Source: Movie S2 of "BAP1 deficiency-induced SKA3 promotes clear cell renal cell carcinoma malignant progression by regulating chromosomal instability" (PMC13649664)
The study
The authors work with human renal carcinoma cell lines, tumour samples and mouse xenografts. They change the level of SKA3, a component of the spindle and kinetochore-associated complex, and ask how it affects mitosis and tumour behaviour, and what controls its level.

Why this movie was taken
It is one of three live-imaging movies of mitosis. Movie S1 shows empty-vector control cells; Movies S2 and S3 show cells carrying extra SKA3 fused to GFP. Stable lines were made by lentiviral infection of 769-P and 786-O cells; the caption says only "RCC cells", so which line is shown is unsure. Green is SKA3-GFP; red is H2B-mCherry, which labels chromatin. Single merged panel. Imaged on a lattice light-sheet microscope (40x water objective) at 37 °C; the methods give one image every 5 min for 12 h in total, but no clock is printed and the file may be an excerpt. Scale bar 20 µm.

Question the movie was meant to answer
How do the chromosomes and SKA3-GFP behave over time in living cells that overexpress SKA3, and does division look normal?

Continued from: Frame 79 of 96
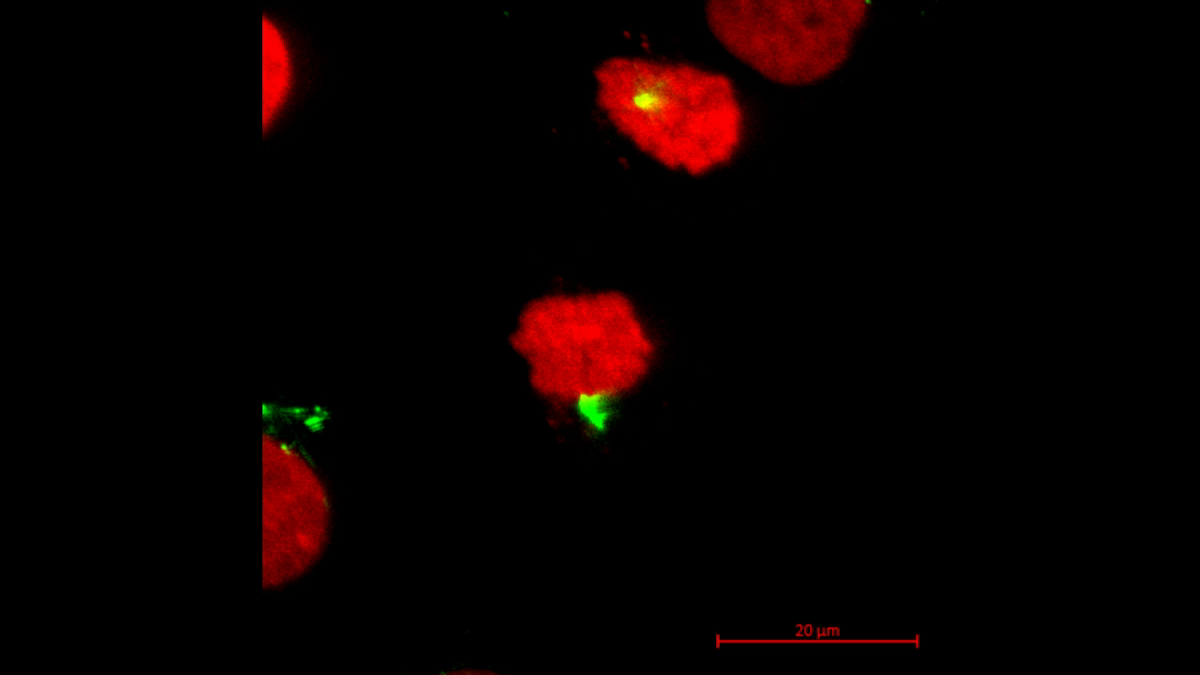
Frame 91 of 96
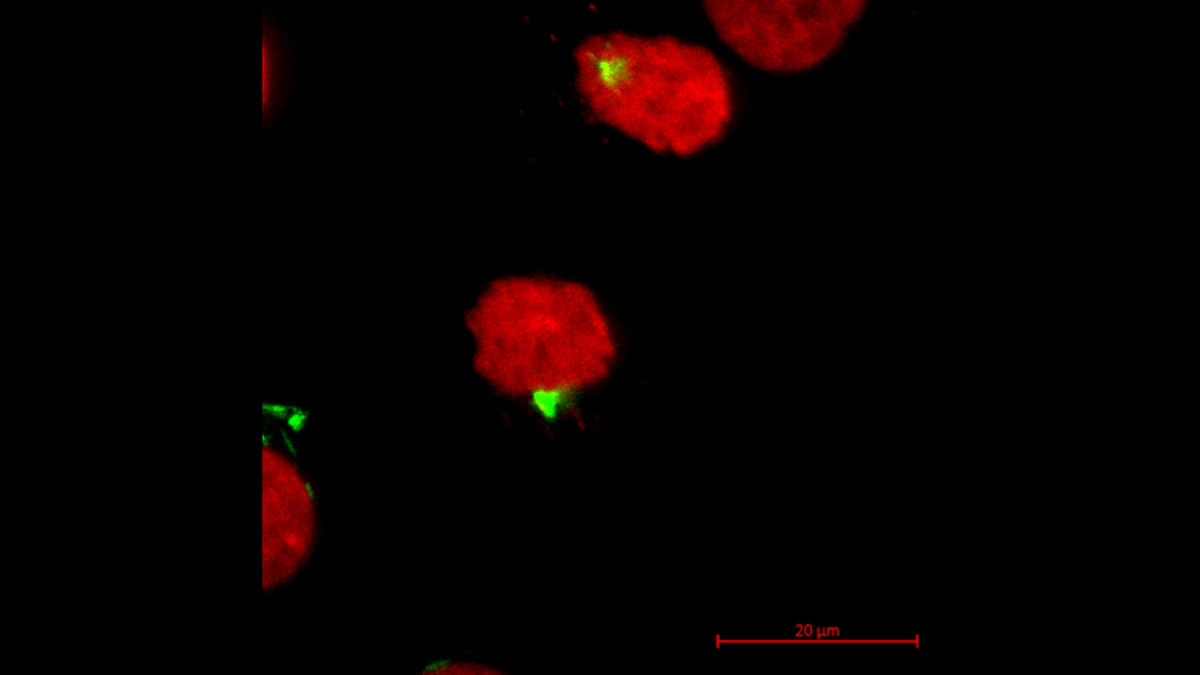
Both daughters are expanding their chromatin into interphase-like nuclei at the same pace. H2B-mCherry has dimmed further, each outline has enlarged by about 15% in area, to roughly 140 µm², and the edges are still scalloped. Decondensation plus protein import through a re-formed envelope would explain this; darker patches may be nucleoli returning, but neither is labelled.

One daughter's SKA3-GFP focus has moved from about 3 to 5 µm off the chromatin centre, still overlapping it. It looks dimmer, and short rays radiate from it (frames 85–91), as if SKA3 coats an aster of interphase microtubules growing from the centrosome. That centrosome may be shifting toward the nuclear edge as the daughter flattens or turns. The other focus stays outside, near 6.5 µm.

An interphase neighbour carries SKA3-GFP in short rods along its nucleus, suggesting that the excess protein also coats microtubule bundles or self-assembles, so not every clump is a centrosome.

Some H2B-mCherry specks cluster near the outer focus, as lysosomes often do, but micronuclei are not excluded. The nuclei are about 27 µm apart without a visible bridge.

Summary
Kinetochores couple chromosomes to spindle microtubules, and the SKA complex, from other work, helps them hold on to dynamic microtubule ends. One renal carcinoma cell completed a bipolar chromosome division here. It began in interphase (frame 1), with SKA3-GFP clumped beside the nucleus. Two new SKA3-GFP foci, probably the poles, arose in prophase (frame 7) and were large by prometaphase (frame 13). Chromosomes gathered between them (frame 25), one beside a pole was no longer seen there by frame 37, and a compact metaphase plate had formed by frame 49, while the spindle rotated. The old clump, as a third focus, appeared to join one pole. Anaphase was visible at frame 55: chromosomes approached their poles while the poles moved apart, and poleward movement was over by about frame 67. Chromatin loosened from frame 73, and by frame 91 two similar nuclei lay about 27 µm apart, each with an SKA3-GFP focus, probably its centrosome. Cytokinesis was not visible. The file holds 16 images, each for six frames; prometaphase to anaphase took seven image steps, about 35 min if the interval is 5 min.

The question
The movie answers this partly. Chromosomes condensed, aligned, split into two similar sets and re-formed nuclei without a visible bridge, lasting laggard or third set. SKA3-GFP marked the poles, spindle threads (frames 19–25) and a band of dots in the plate core (frames 31–49), then poleward caps on the separating sets (frames 55–61) that were mostly lost by frame 67. This is the behaviour expected of kinetochore SKA, though sister pairs were not resolved. The authors caption the movie as showing micronuclei and a lagging chromosome. The best candidate laggard is a dim mass trailing one set at frame 55, similar in size and brightness to the clearer lagging chromatin in Movie S3, but gone from view at frame 61. The H2B-mCherry specks were already present at frame 1, so at least those did not come from this division, and no distinct new micronucleus was seen. Passage from prometaphase to anaphase was no slower than in the Movie S1 control cell (ten steps, if intervals match). One cell cannot reveal rare errors, gain or loss of single chromosomes, or the effect of SKA3 dose.

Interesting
First, the interphase SKA3-GFP clump was apparently not the source of the two poles: it stayed separate, crossed the forming plate and apparently merged with a pole (frames 7–49). It could be an aggregate carried poleward, or an extra centrosome clustering. I am moderately sure of the path and the merging, unsure of its identity. Centrin and pericentrin labelling, with dynein or HSET (KIFC1) inhibition, would separate these.

Second, an interphase neighbour carries SKA3-GFP in rods and fibres (frames 37–91), and one daughter's focus grows short rays (frames 79–91). Excess SKA3 may coat or bundle microtubules outside mitosis, or self-assemble. The structures are clear, their nature a guess. Tubulin labelling, nocodazole, a microtubule-binding mutant and endogenously tagged SKA3 would test it.

Third, H2B-mCherry specks stayed off the plate, and some lay near a daughter's SKA3-GFP focus at frame 91; the Movie S1 control cell showed none as bright. They could be lysosomal mCherry or acentric DNA and small micronuclei from an earlier division, with lysosomes somewhat more likely, at low confidence. LysoTracker, a DNA dye and centromere staining would decide, with a check in many control cells.

